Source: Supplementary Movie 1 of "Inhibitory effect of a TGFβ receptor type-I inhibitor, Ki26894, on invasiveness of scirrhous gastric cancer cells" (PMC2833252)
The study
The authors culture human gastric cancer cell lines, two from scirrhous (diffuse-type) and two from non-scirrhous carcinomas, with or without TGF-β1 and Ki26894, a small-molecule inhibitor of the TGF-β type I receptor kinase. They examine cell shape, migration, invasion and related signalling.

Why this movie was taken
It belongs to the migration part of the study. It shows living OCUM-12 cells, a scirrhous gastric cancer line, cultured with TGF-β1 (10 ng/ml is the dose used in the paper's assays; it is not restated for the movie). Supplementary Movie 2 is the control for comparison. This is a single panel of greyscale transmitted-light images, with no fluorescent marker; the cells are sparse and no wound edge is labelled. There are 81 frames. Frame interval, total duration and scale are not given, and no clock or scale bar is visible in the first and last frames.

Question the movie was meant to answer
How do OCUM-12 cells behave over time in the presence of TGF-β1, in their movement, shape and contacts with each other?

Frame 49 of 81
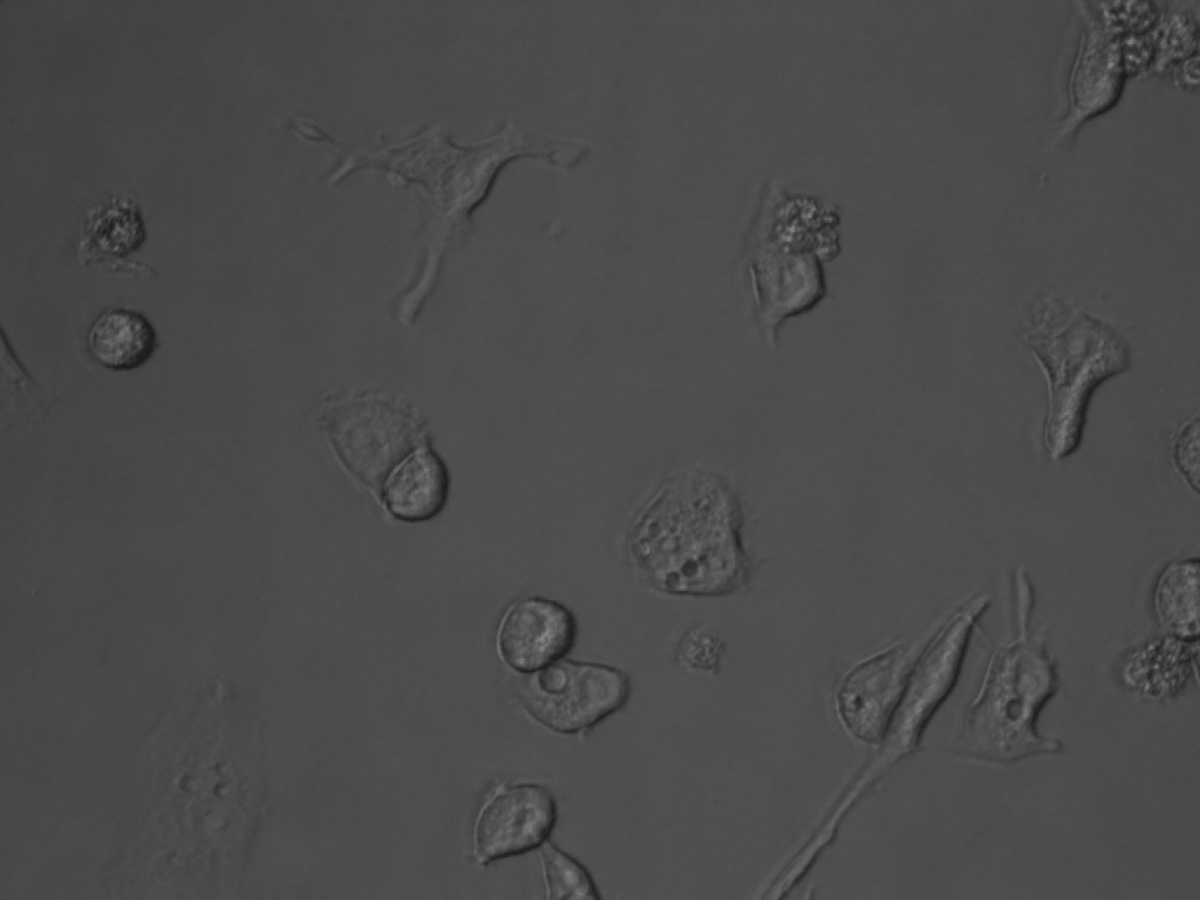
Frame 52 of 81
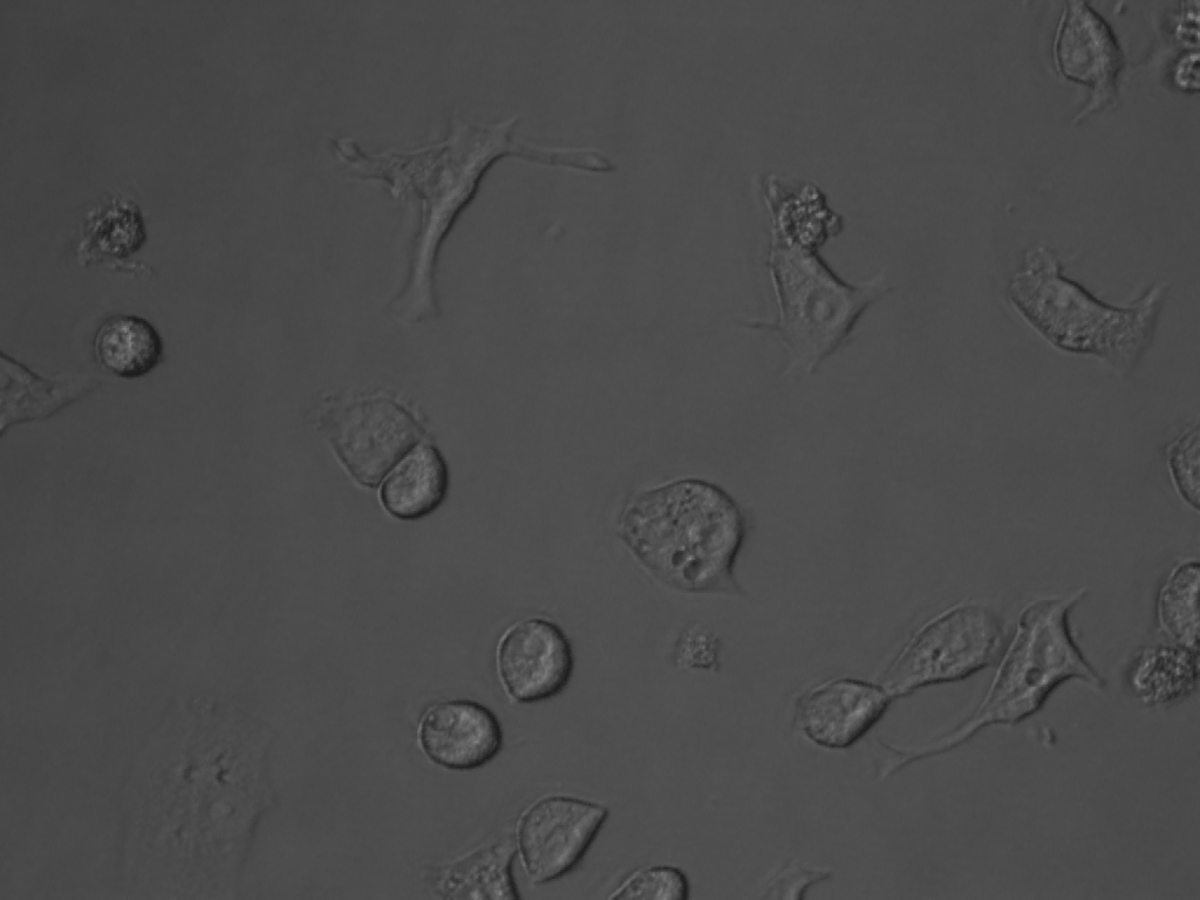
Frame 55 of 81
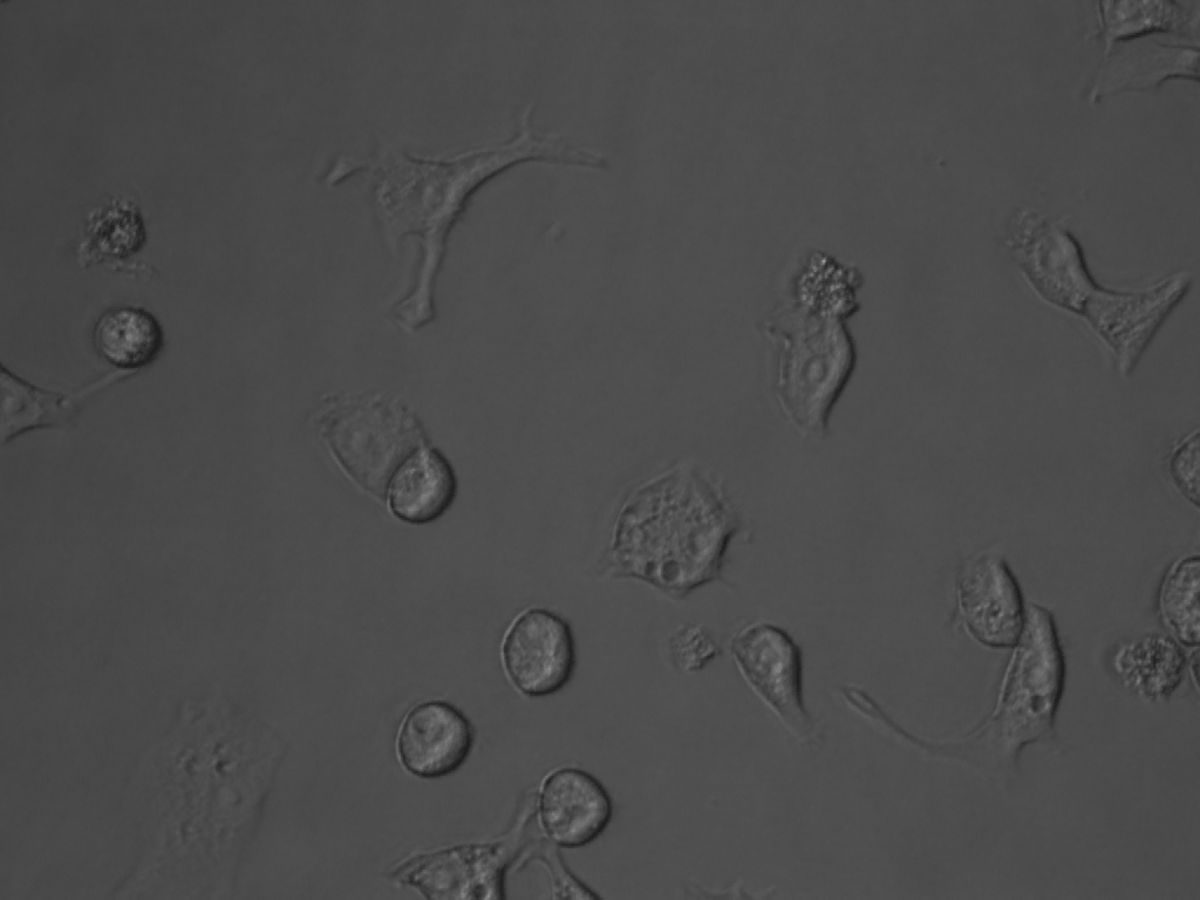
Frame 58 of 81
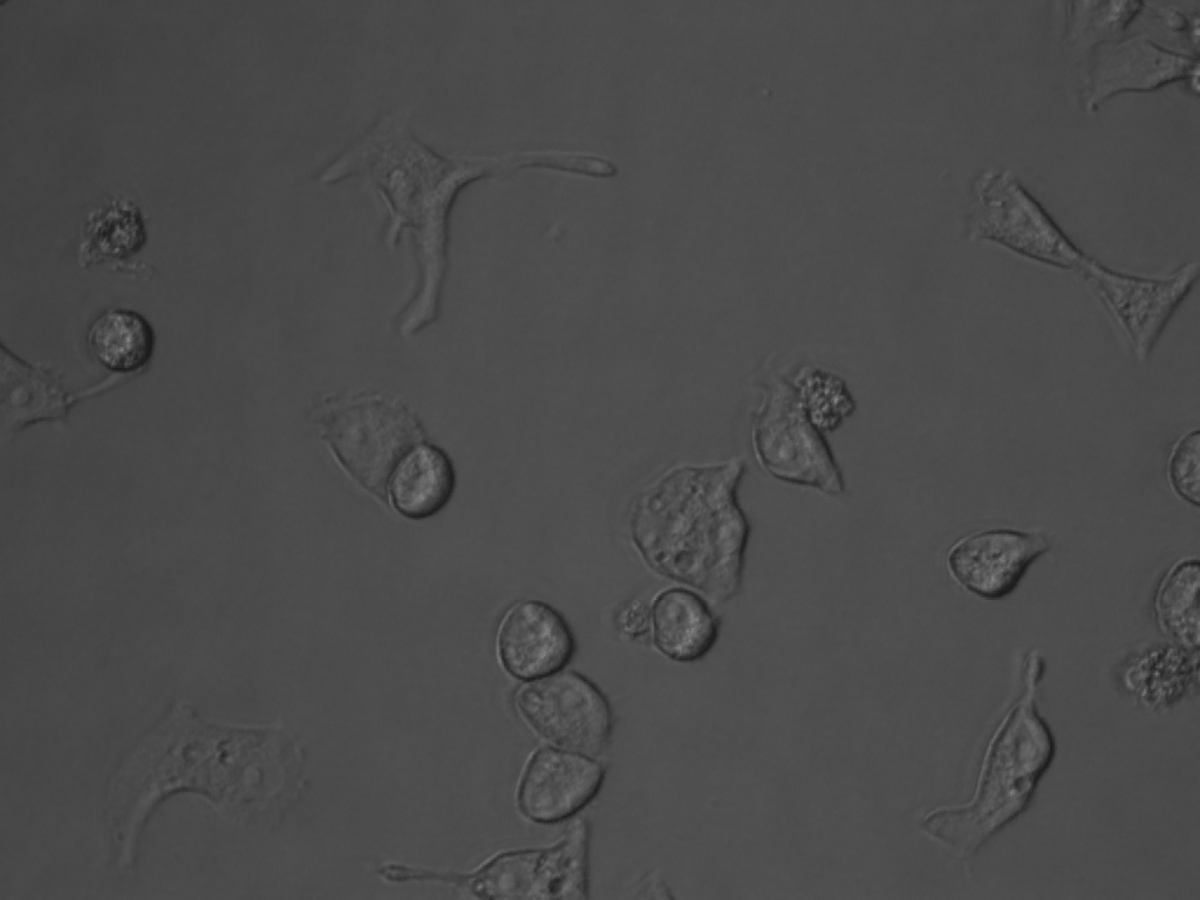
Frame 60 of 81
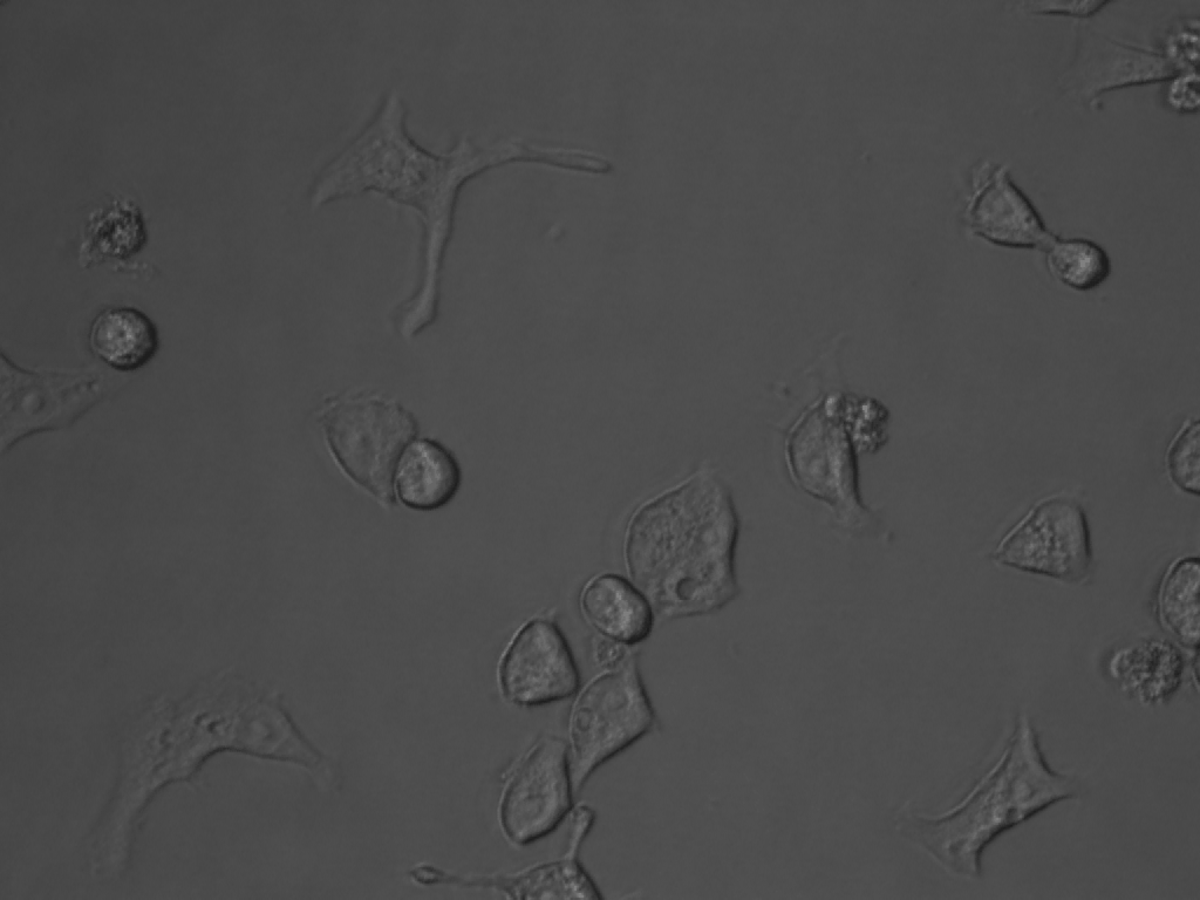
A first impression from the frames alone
A cell pulled into a narrow waist by opposed ends dies in two steps. After losing its link to the follower the leader stretched crosswise (51-55), narrowed to a slender bridge between two spread halves (58), rounded one half while the other stayed spread (60), and was a compact blebbed cluster by 62. Only one half showed a nucleus. This resembles traction-driven cytofission, in which one adherent cell tears itself into nucleated and anucleate parts, but here it ends in death of both halves. Whether stretching caused the death, or early death caused the waist, is unknown. Two overlapping cells dying together is less likely but not excluded.

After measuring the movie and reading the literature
Stretched two-lobed cancer cell rounds up and dies
In one cell of one movie, a crawling gastric cancer cell given TGF-β1 was drawn into two spread lobes joined by a thin neck, rounded up one lobe after the other without splitting, and died; but it had earlier been longer and survived, so stretching alone does not explain the death.

What cannot be settled comes first. There is one such cell, in one movie, with no marker for nucleus, caspase or membrane integrity. The cause of its death is untested, and the one comparison available goes against a simple stretch-kills reading.

The event itself is real. After its link to a following cell broke, an OCUM-12 cell spread at opposite ends. Between frames 51 and 59 its segmented length rose from 158 to 273 px and its middle narrowed, to a neck of roughly 12-13 px. The far corner touched the image border, so a pull from outside the field cannot be excluded. At frame 60 one lobe was a smooth ball and the other still spread; at 61 both were balls in contact. Blebs lasted to 69, and at 70 the remains abruptly became flat and granular. No frame jump or brightness change in this window explains it, and the sampled shift at 57 was about 3 px.

It was very probably one cell: it tracks back to a single leader, and a nucleus is seen only in the left lobe. The neck never broke, so this is at most an unfinished cytofission.

The cause is the weak point. Death followed 1 of 5 stretched or necked episodes that I noted, a hand-picked list. The same cell was longer at frames 40-41, about 347 and 370 px by eye against about 265 px at 59, withdrew its tail and crawled on. The others were a necked cell at 50, a three-armed cell and a long cell at 77-79, the first and last followed only briefly. Of two deaths whose onset was seen, the second showed no waist, although it was partly out of field and crosses a time jump. On the other side, rounding came one frame after the thinnest neck, and the two-sided spread differed from the earlier tail, so a contribution from tension stays possible.

The control has no comparable cell. Its new daughter cells bleb and recover, so blebs alone do not prove death.

The paper uses the movie only for migration; Figures 2-5 show nothing of this kind. Raised RhoA and p-myosin fit contractility without testing this event. The nearest opened accounts are elongation-linked death in DOCK8-deficient T cells and cytofission. What is left as new is one cell's order of events.

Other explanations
CAUSE. (a) Stretch contributes to death (0.25). For: rounding begins one frame after the longest point of this episode and the thinnest neck; the two-sided spread shape was unlike the earlier single-tailed stretch. Against: longer earlier stretch survived; death in 1 of 5 noted episodes; about eight frames of smooth blebs do not suggest an immediate tear. (b) Early death causes the waist (0.15). For: commitment can precede rounding (general knowledge). Against: area grew and both lobes kept spread, pointed corners to 59. (c) Coincidence (0.6). For: a death without visible waist, granular dead cells present from the start. Against: timing is close.
IDENTITY. Two overlapping cells (0.05): a notch appears at the lower edge at 55, but the track comes from one cell and only one nucleus is seen. Late cytokinesis or mitosis (0.03): no rounding before the waist and no second nucleus. Completed cytofission (<0.05): the neck never broke. Artefact (0.01): a check.
FIRST LOBE'S ROUNDING. An ordinary recoil or tail-retraction bulb (0.5, compatible with the above): bulbs at 29, 45 and 50 without evident death; but this lobe is larger and the whole cell rounded a frame later.
BLEBS AS A DEATH SIGN. Control daughters bleb transiently and recover (frames 22-26), so blebs alone are not death; the collapse at 70 is what identifies it.

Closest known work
Nearest opened: PMC13314484 (passages), review of DOCK8: CD8 T cells lacking DOCK8 elongate abnormally during migration and die by non-caspase cytothripsis. Same: an elongated migrating cell dies. Differs: mutant T cells in tight spaces, an established cause; here one adherent cancer cell with apoptosis-like blebbing.
PMC2645504 (passages opened): cytofission model; its background describes multinucleate cells torn into fragments by several leading edges. Same: opposed fronts and thinning middle. Differs: model and Dictyostelium, separation completes, no death reported in the passages read.
PMC10478007 (migration-induced cell shattering): tried, not in the open collection.
PMC4552846 (not opened; abstract only): cut anucleate fragments bleb.
PMC2833252 (opened): source paper, migration only.
Left as new: only the order seen in one cell, an unfinished dumbbell whose lobe without visible nucleus rounded a frame before the nucleated one. The parts are ordinary. The searches did not return this exact sequence, which is weak evidence of absence.

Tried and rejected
Splice, drift or brightness artefact: not supported in this window, though drift was sampled every eighth frame only. Second nucleus: looked for in frames 50-61; none visible, but the close-up crop cuts part of the cell at 50-54 and 61, the wider view is coarser, and transmitted light cannot exclude a small one. Overlapping cells: unlikely from the backward track. Stretch as sufficient cause: not supported. Control repeat: not testable. Segmented neck width overstates the neck because of the halo, so line profiles were added. At 48 segmentation picked another object and the value was discarded; 49 and 50 may include the tail. Not done: an exhaustive census of stretched cells and deaths.

